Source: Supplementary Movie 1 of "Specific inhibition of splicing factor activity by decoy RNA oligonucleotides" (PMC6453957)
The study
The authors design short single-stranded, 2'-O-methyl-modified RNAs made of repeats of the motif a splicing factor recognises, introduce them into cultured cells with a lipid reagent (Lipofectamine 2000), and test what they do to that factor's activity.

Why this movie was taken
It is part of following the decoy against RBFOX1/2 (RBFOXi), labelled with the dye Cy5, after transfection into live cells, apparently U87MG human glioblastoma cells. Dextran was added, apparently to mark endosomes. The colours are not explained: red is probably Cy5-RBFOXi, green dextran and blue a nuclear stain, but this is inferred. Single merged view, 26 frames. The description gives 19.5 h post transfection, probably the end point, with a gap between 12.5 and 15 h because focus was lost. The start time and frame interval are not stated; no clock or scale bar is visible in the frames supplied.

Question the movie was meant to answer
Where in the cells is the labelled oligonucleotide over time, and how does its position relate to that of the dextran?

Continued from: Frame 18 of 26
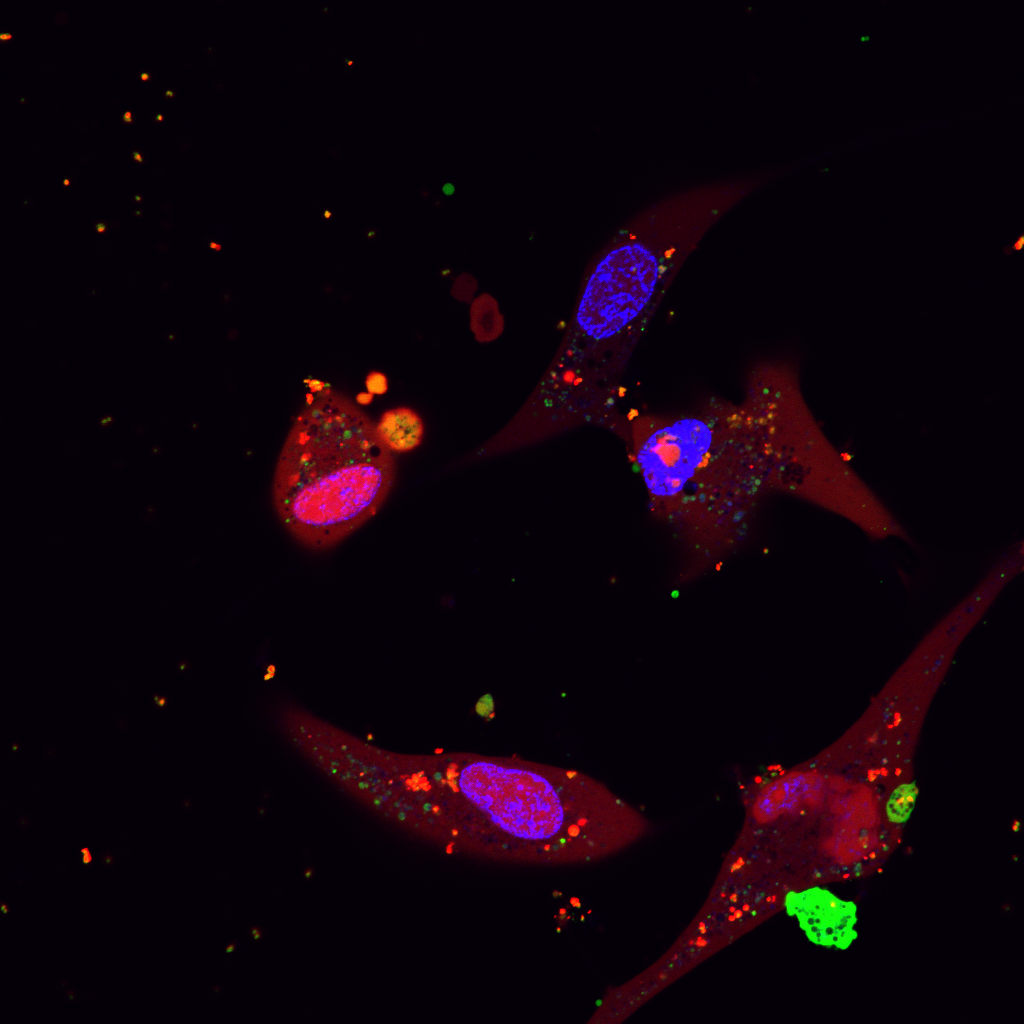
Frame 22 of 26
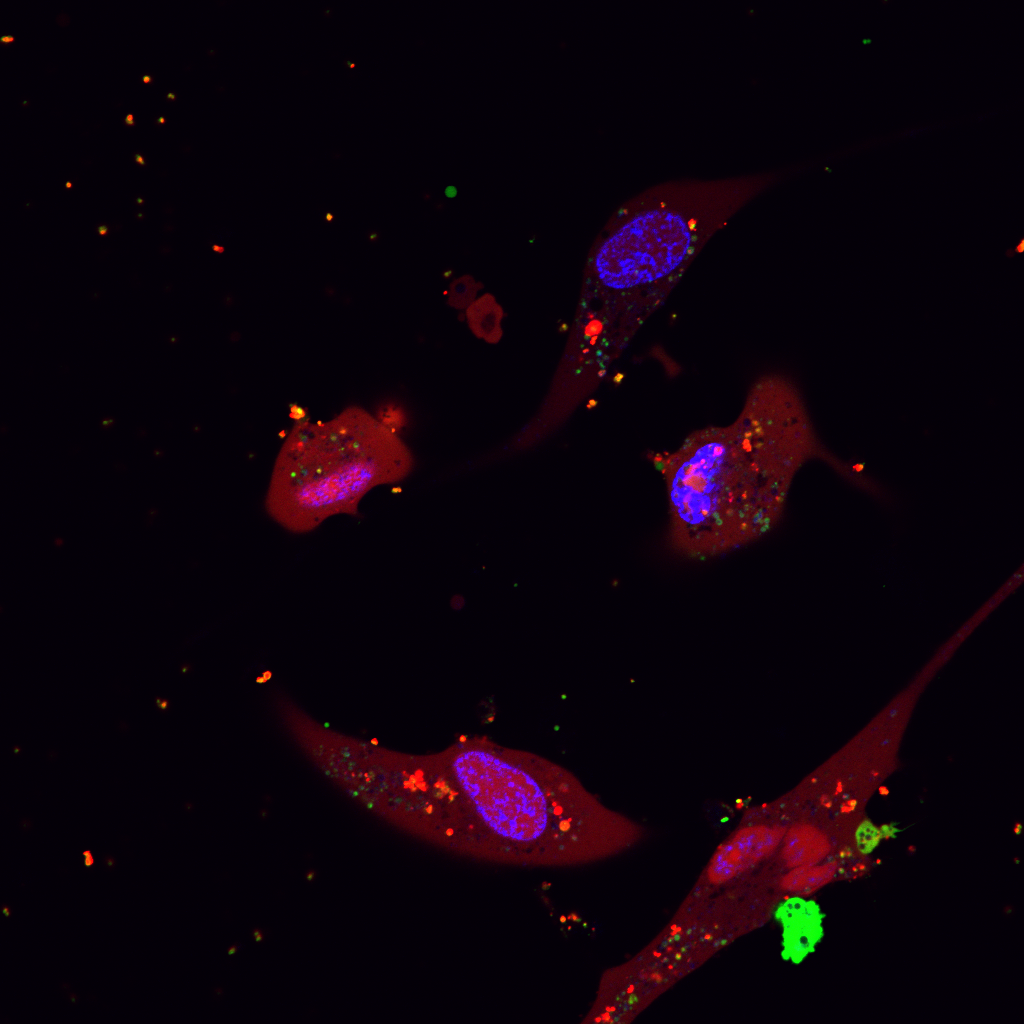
The pair is separating as the lower cell withdraws. Its stout arm thins to a faint strand that swells and breaks up, its body compacts, and its upper partner moves off, opening a gap. The brighter cytoplasm probably reflects thickening. Its nucleus shrinks in profile, and the brightest nucleolar Cy5 loses about two-thirds of its area, so even this long-lasting pattern is weakening or leaving the section. Its partner's nucleus stays comparatively Cy5-poor.

The large cell narrows and its horseshoe nucleus creases into three lobes, possibly still joined outside this optical section. Cy5 fills them diffusely. The small dextran-bright body follows and sprouts spiky projections, so it may still be active, or its membrane is being stretched.

The tail fragment above the migrating cell dims, then loses its diffuse dextran but leaves particles behind, suggesting rupture; defocus is possible. The neighbouring cytoplasm shows no matching dextran gain.

The leftmost cell spreads toward the round body as that body loses dextran signal and fades, through engulfment, leakage or defocus. Its nuclear Cy5 dims as the nuclear profile shrinks by almost half, while its cytoplasm stays bright, so the nucleus is probably leaving the optical section and export is not shown.

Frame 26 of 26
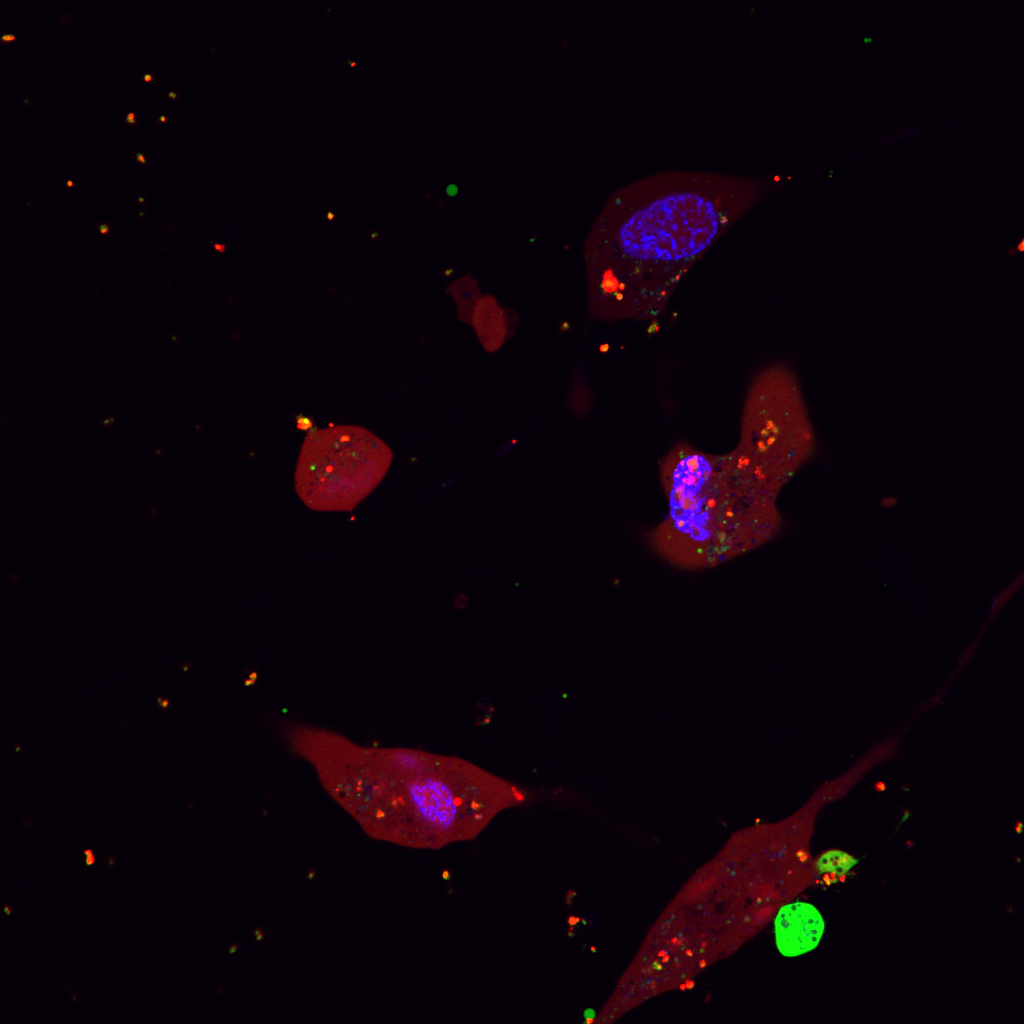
Several cells are contracting and thickening, so their nuclei are probably lifting out of the optical section. The leftmost cell compacts as its nucleus blurs, the migrating cell shortens around a smaller nuclear profile with a faint lobe above, and the large cell's three lobes merge into the cytoplasm. Because extracellular particles stay sharp, a whole-field focus drift is unlikely, and this need not be Cy5 export or nuclear loss.

The paired cells pull in their tails, leaving small remnants. The lower keeps bright nucleolar Cy5 and the upper stays Cy5-poor, so this difference lasts to the end. Dextran remains mainly vesicular, but its vesicle signal per cell area falls by about 40%, more than that of Cy5 vesicles, while a persistent extracellular clump dims only slightly. Vesicles rising out of the section or losing dextran could explain this; bleaching alone is less likely.

The larger dextran-bright body turns angular, then smooth and round at nearly constant size. It is probably still sealed and contractile, which weakens the earlier idea of degeneration, although its saturated signal would hide a moderate loss. The round body beside the leftmost cell vanishes with no matching dextran gain in that cell, so engulfment is unproven.

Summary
A decoy RNA delivered by lipid must enter vesicles, escape and reach the nucleus, where RBFOX proteins regulate splicing. The start time is unstated and the 12.5–15 h gap cannot be placed. If frame 26 is 19.5 h and the other frames are evenly spaced, the interval is at most about 43 min. Channel identities are inferred.

At frame 1, Cy5 was already in vesicles, cytoplasm and some nuclei. By frame 3, blebbed cells had re-spread and the section passed through wider nuclei, revealing bright, probably nucleolar Cy5. It became diffuse in the leftmost nucleus by frame 5 and in the migrating cell around frames 9–11, and faded in the upper paired cell. The lower paired cell kept compact bodies while its nucleoplasm dimmed over frames 8–11. Dextran remained mainly vesicular except in two cells that held it in cytosol and nucleus. Both rounded by frame 11; one was gone by frame 15, and the other probably fragmented or returned to focus before disappearing by frame 26. The surviving cells moved, some folded their nuclei, and most finally contracted, which probably lifted some nuclei out of the section.

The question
The movie answers this partly. Labelled oligonucleotide, or its dye, occupies vesicles, cytoplasm and nuclei, with strong nuclear signal in several cells and little in the upper paired cell. Dextran stays mostly in vesicles, some shared with Cy5 and many not. Where dextran is free it enters nuclei, so its absence from the other nuclei shows that Cy5 reaches them without wholesale dextran release. Extracellular particles carry both signals, so some overlap may arise before uptake; the brightest Cy5 nucleoli also show in the dextran channel, so some may be spectral crosstalk.

Individual escape events are not seen. Cytosolic Cy5 rose relative to dextran in the two dextran-filled cells, which suggests continued release, but focus and cell thickness confound accumulation elsewhere. Dextran vesicle signal per cell area fell by about half from frame 3 to 26, mostly late. A single merged section cannot establish intact decoy, RBFOX binding or altered splicing; single-labelled nucleic acids can be degraded to free dye (PMC4482072).

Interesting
1. Cy5 shifts from probable nucleoli to nucleoplasm in the leftmost and migrating cells, whereas the lower paired cell loses nucleoplasmic Cy5 and keeps bright nucleoli, which weaken only after frame 18. Nucleolar retention may be reversible and depend on dose or stress. Microinjected LNA oligonucleotides enter nuclei within minutes but avoid nucleoli (PMC6344898), so chemistry, protein binding or dye may matter. I am moderately sure of the shifts, less of their cause. Z-stacks with a nucleolar marker, FRAP, and free-dye and scrambled-oligonucleotide controls would test it.

2. Both cells with cytosolic dextran rounded and disappeared, while the vesicular-dextran cells stayed. Membrane damage may predispose cells to detachment or death, but the companion movies weaken this: one cell with cytosolic dextran apparently remains attached at the field edge, and cells with vesicular dextran fragment or lyse. Galectin-3 and caspase reporters, a membrane-impermeant dye and many tracked cells would test it.

3. The adjoining paired cells keep different nuclear Cy5 levels through frame 26 although both show cytoplasmic Cy5; neighbours differ similarly in the companion movies. Unequal dose, import or binding could explain this. I am fairly sure of the difference and unsure of the kinship. Lineage tracking before transfection, whole-nucleus Cy5 measurement and a single-cell RBFOX splicing reporter would test it.

